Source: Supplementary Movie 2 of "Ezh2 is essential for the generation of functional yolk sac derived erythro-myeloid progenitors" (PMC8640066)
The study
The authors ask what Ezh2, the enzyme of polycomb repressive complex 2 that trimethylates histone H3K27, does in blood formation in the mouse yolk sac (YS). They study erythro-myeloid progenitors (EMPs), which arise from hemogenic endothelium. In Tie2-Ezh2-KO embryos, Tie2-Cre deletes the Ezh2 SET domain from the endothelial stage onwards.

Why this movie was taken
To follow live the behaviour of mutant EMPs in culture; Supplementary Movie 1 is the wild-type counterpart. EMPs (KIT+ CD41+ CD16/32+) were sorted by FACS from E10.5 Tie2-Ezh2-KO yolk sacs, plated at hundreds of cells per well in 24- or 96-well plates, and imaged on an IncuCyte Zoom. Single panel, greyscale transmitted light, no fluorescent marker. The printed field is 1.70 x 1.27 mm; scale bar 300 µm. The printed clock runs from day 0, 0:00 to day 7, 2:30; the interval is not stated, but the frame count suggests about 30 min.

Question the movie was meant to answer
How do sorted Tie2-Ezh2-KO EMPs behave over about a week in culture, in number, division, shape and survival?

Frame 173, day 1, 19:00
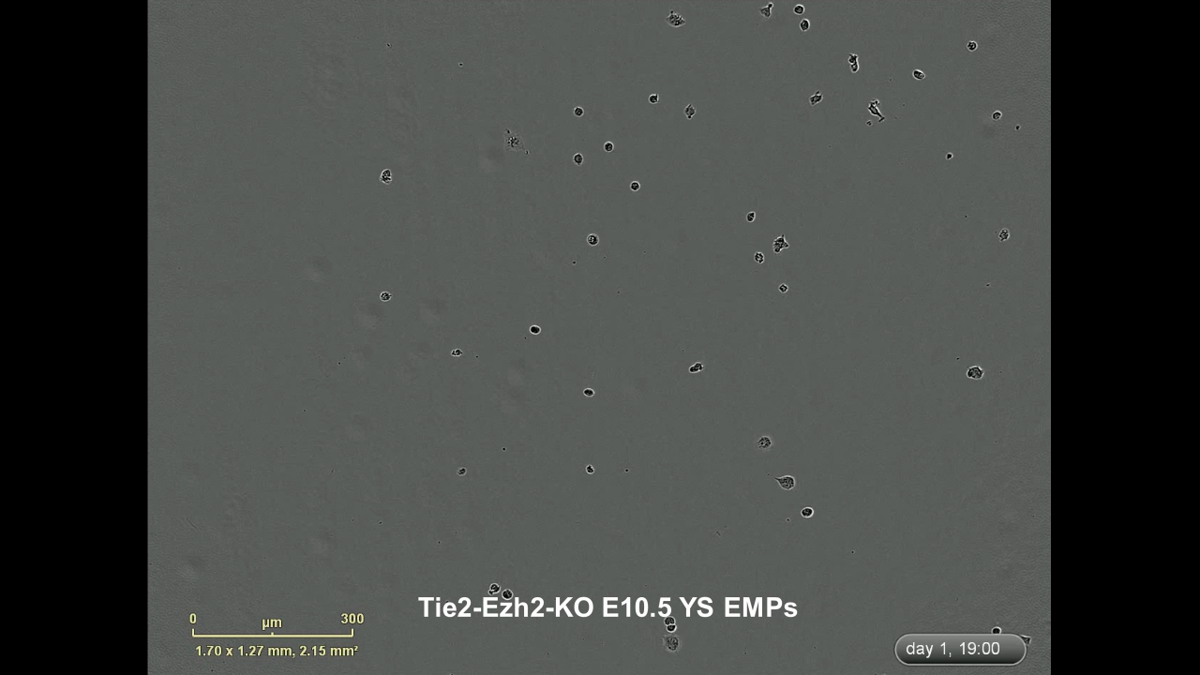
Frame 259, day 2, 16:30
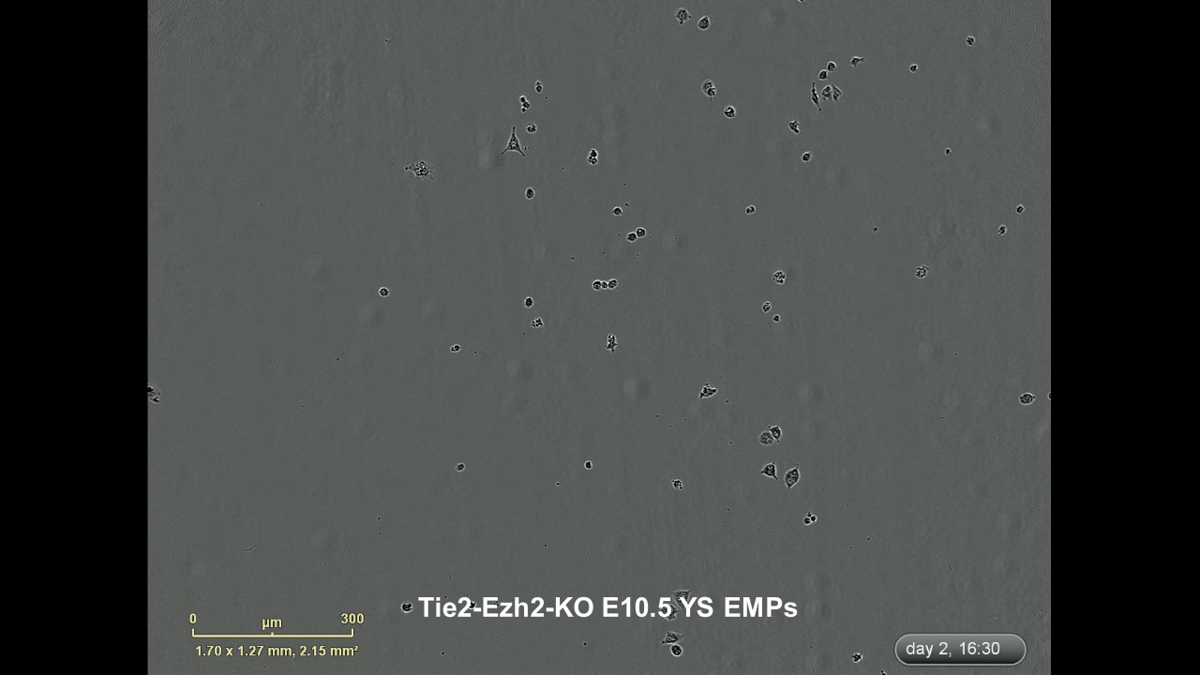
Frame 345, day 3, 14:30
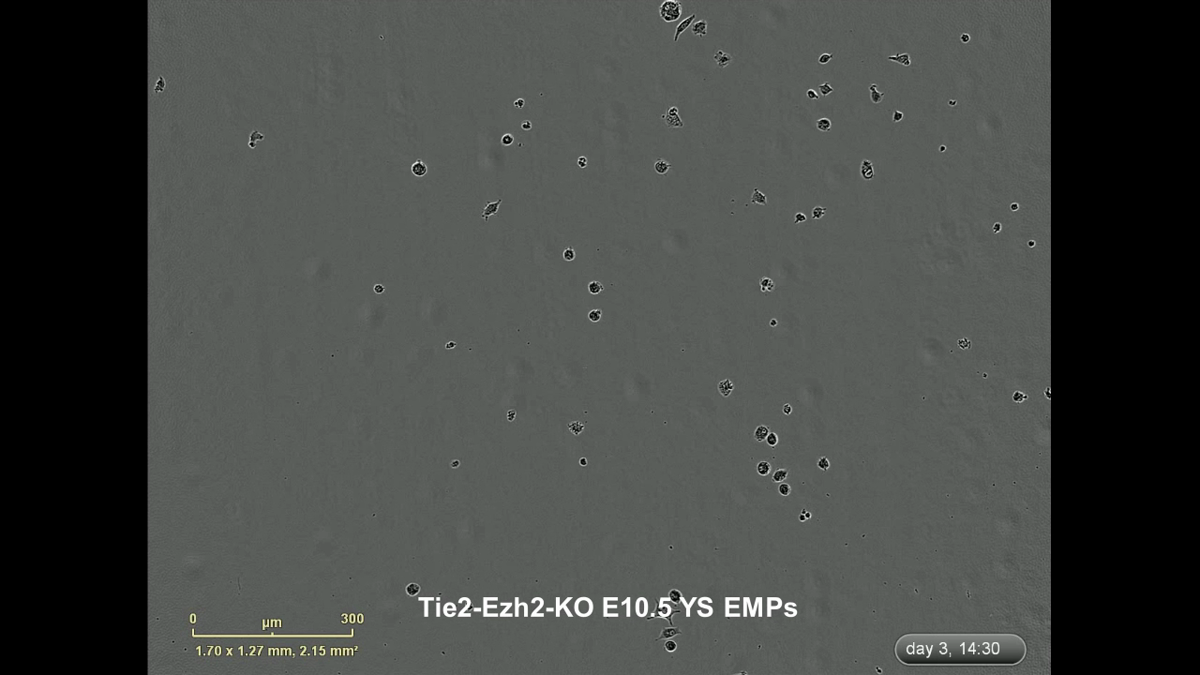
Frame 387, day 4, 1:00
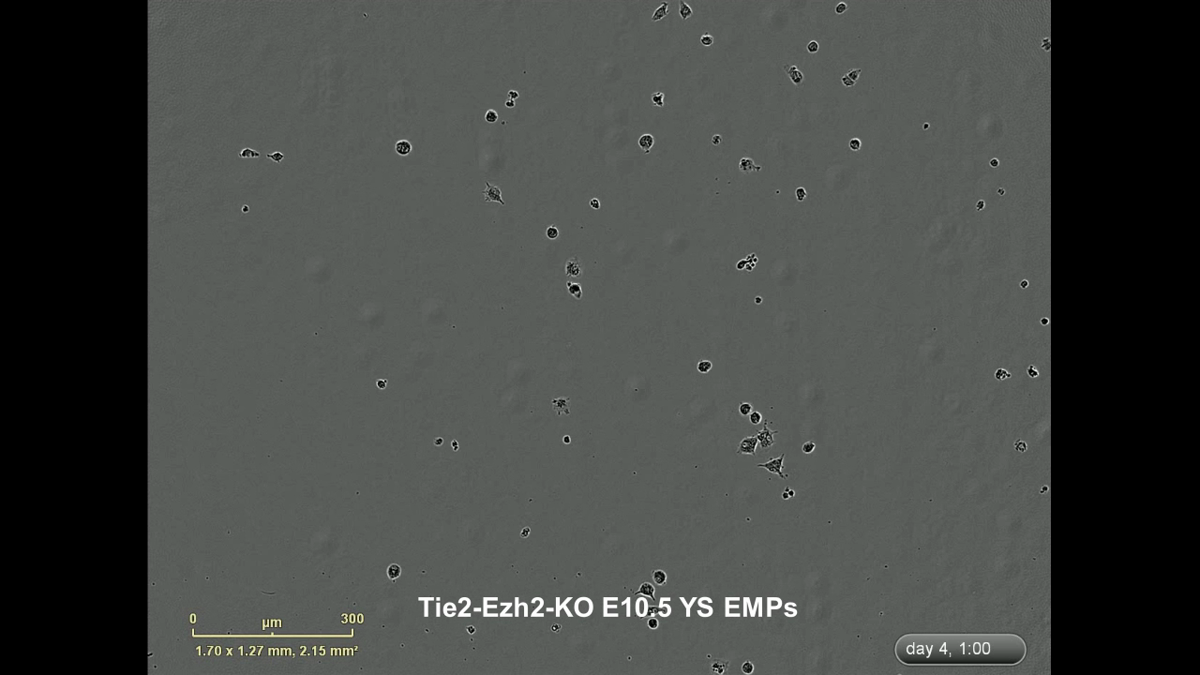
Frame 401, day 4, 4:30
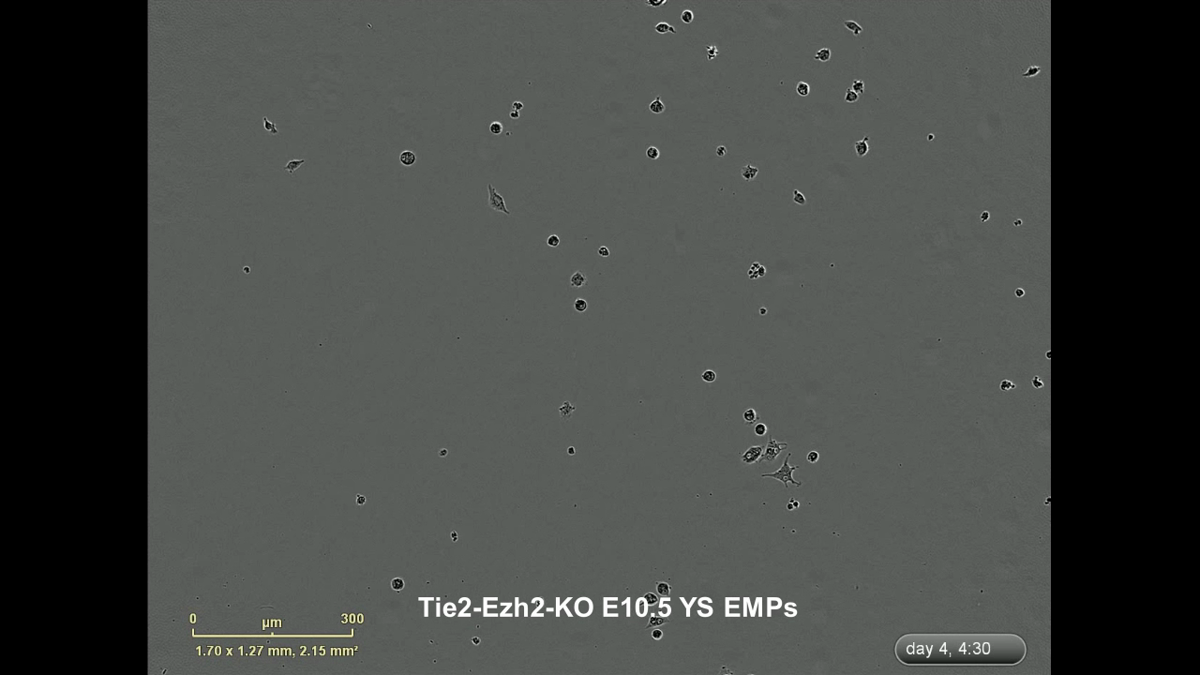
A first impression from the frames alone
Mutant EMPs stop travelling at about the same time as they stop multiplying, but keep changing shape. Seen: on days 0-2 cell positions reshuffle so much between sampled frames that founders cannot be followed. From about day 3, 14:30 to day 6, 21:30 the same constellation (upper-left doublet, central pair, column of upper round cells, lower-right group) is recognisable almost cell for cell. A minority still move, such as the branched cell of day 4. Cells still round, bleb and spread in place. Inference: arrest of division and arrest of displacement may be one state change (adherent maturation, senescence-like state or loss of cytokine response) that spares cortical actin activity. The notes' closing phrase 'motile, shape-changing cells' blurs this. Alternatively, early displacement was partly loose cells carried by medium, and what changed was attachment.

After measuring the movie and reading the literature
Mutant blood progenitors settle over days, then stay
In one movie of mouse yolk sac blood progenitors lacking Ezh2, cells stop travelling over several days and go on changing shape in place, and three divisions seen in already settled cells show that stopping travel need not mean stopping division.

What is missing comes first. The deciding test, whether each cell stops travelling before or after its last division, could not be run: automatic lineage links were mostly chance encounters. No flow control exists, and there is one mutant movie. Cause is untested.

What is seen: after correcting stage jitter and field jumps, the fraction of mutant cells moving more than 30 µm in four hours goes from 0.41 at 24 h to 0.2-0.3 at 36-78 h, 0.12 at 84 h, 0.28 at 90 h and at most 0.05 from 102 to 162 h. A track-free overlap measure agrees. Late cells still round and spread in place. So displacement does fall and shape change continues.

The fall is not a common slowing. Mobile cells number about four to nine per frame from 30 to 84 h while settled cells rise from 4 at 24 h to 38 at 84 h. Of 39 tracks crossing 125 h, 29 had once been more than 40 µm away; they arrived between about 20 and 117 h, 22 of them at 63-99.5 h. In the lower-right group, all three divisions followed, at about 44.5, 63 and 66.5 h, were of settled, spread cells. For this group, immobility did not mean arrest.

Timing at the population level is less clear. Object number levels at 42-50 h, but that is a net count; a probable division occurs at 80-81 h and a possible one at 128 h. The published area curve flattens near 100-110 h. A rough coincidence of waning division and waning movement is therefore not excluded; a single coupled switch is simply not shown.

Passive transport contributes. Aligned downward streams follow the 92.5 h jump, and the roaming pool vanishes afterwards; 7 of the 29 tracks settle then. At 36-48 h directions are nearly random and some movers have tails, but directions at 24 h are aligned too.

The wild-type movie also accumulates settled cells, 6 to 35 per frame between 24 and 78 h. Its mobile number grows to 47 at 66 h, then falls to 23 at 78 h, perhaps through crowding. The likeliest account is ordinary maturation into adherent, macrophage-like cells (identity inferred from shape), with no replacement in the mutant.

The paper reports the division arrest; the passages and Supplementary Fig. 3 that I read do not mention displacement. The nearest opened paper describes Ezh2-null dendritic cells trapped yet oscillating in place; motility loss with maturation is also known. What is left is a modest time course.

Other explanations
(1) One state change stopping both together (first reader): about 0.12. For: both wane within days, and at population level settling (22 of 29 at 63-99.5 h) overlaps the last seen divisions. Against: 3 in-place divisions of settled cells, asynchronous settling, settling in WT. It may still hold for the roaming cells, where the per-cell test is missing.
(2) Loose cells carried by medium, then attached or lost: about 0.2 as the main cause. For: aligned downward streams at 90-102 h (mean vy 20-28 µm/h, resultant 0.72-0.86), in smaller cells, after the 92.5 h jump, and the mobile pool is gone straight afterwards; 7 of 29 tracks settle then. Against: from 36 to 48 h resultant 0.12-0.14, and some movers have tails. But a high resultant also occurs at 24 h (0.81), so early transport is not excluded. The flow control cannot be run here.
(3) Ezh2-specific over-adhesion through talin: about 0.08. For: published dendritic cell result. Against: WT settles too; mutants roam for days. No adhesion marker.
(4) Dead or dying cells: a minority of small fixed bodies (for example the triplet at x658 y515); fraction not counted.
(5) Senescence-like state: cannot tell.
(6) Registration artefact: unlikely, given the low late floor and the track-free measure.

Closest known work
PMC5095081 (opened, Ezh2 passages): nearest. Ezh2-deficient mature dendritic cells on integrin ligand spread, are trapped, and some oscillate at an anchored position; rescued by cytosolic Ezh2. Same: anchored but active Ezh2-null blood cells. Differs: adult dendritic cells, coated surface, no time course or division. Cause here untested.
PMC9519589 (opened, motility passages): human progenitors tracked for 7 days; speed falls during erythroid commitment and in terminal megakaryocyte maturation. Same: motility loss with maturation. Differs: species, lineage, collagen gel, no Ezh2.
PMC8640066 (opened): same movie; division arrest only.
PMC3296313 and PMC12934985: search openings only, not opened.
Left as new: a time course of settling in Ezh2-null EMPs in one field, with three in-place divisions.

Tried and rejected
Phase correlation locked on a fixed pattern; replaced by a point-displacement histogram and corrections from detected cells and tracks. A late revival of mobility (0.29 at 162 h) was the uncorrected 166.5 h jump; 0.05 after correction. A check gave no output. Of 13 automatic 'split' births most were encounters; doublet candidates mix divisions, contacts and lobed cells, and their 12 h counts (24 at 24-36 h, 25 at 48-60 h, still 10-18 after 72 h) do not fall to zero, so they cannot date the arrest. Only 60 of 84 late candidates were displayed. WT mask overlap to 168 h may be biased by crowding. Correction to my first draft: 29 of 39 tracks, not 27, had been >40 µm away, and the claim of a two-day lag after division arrest is withdrawn.

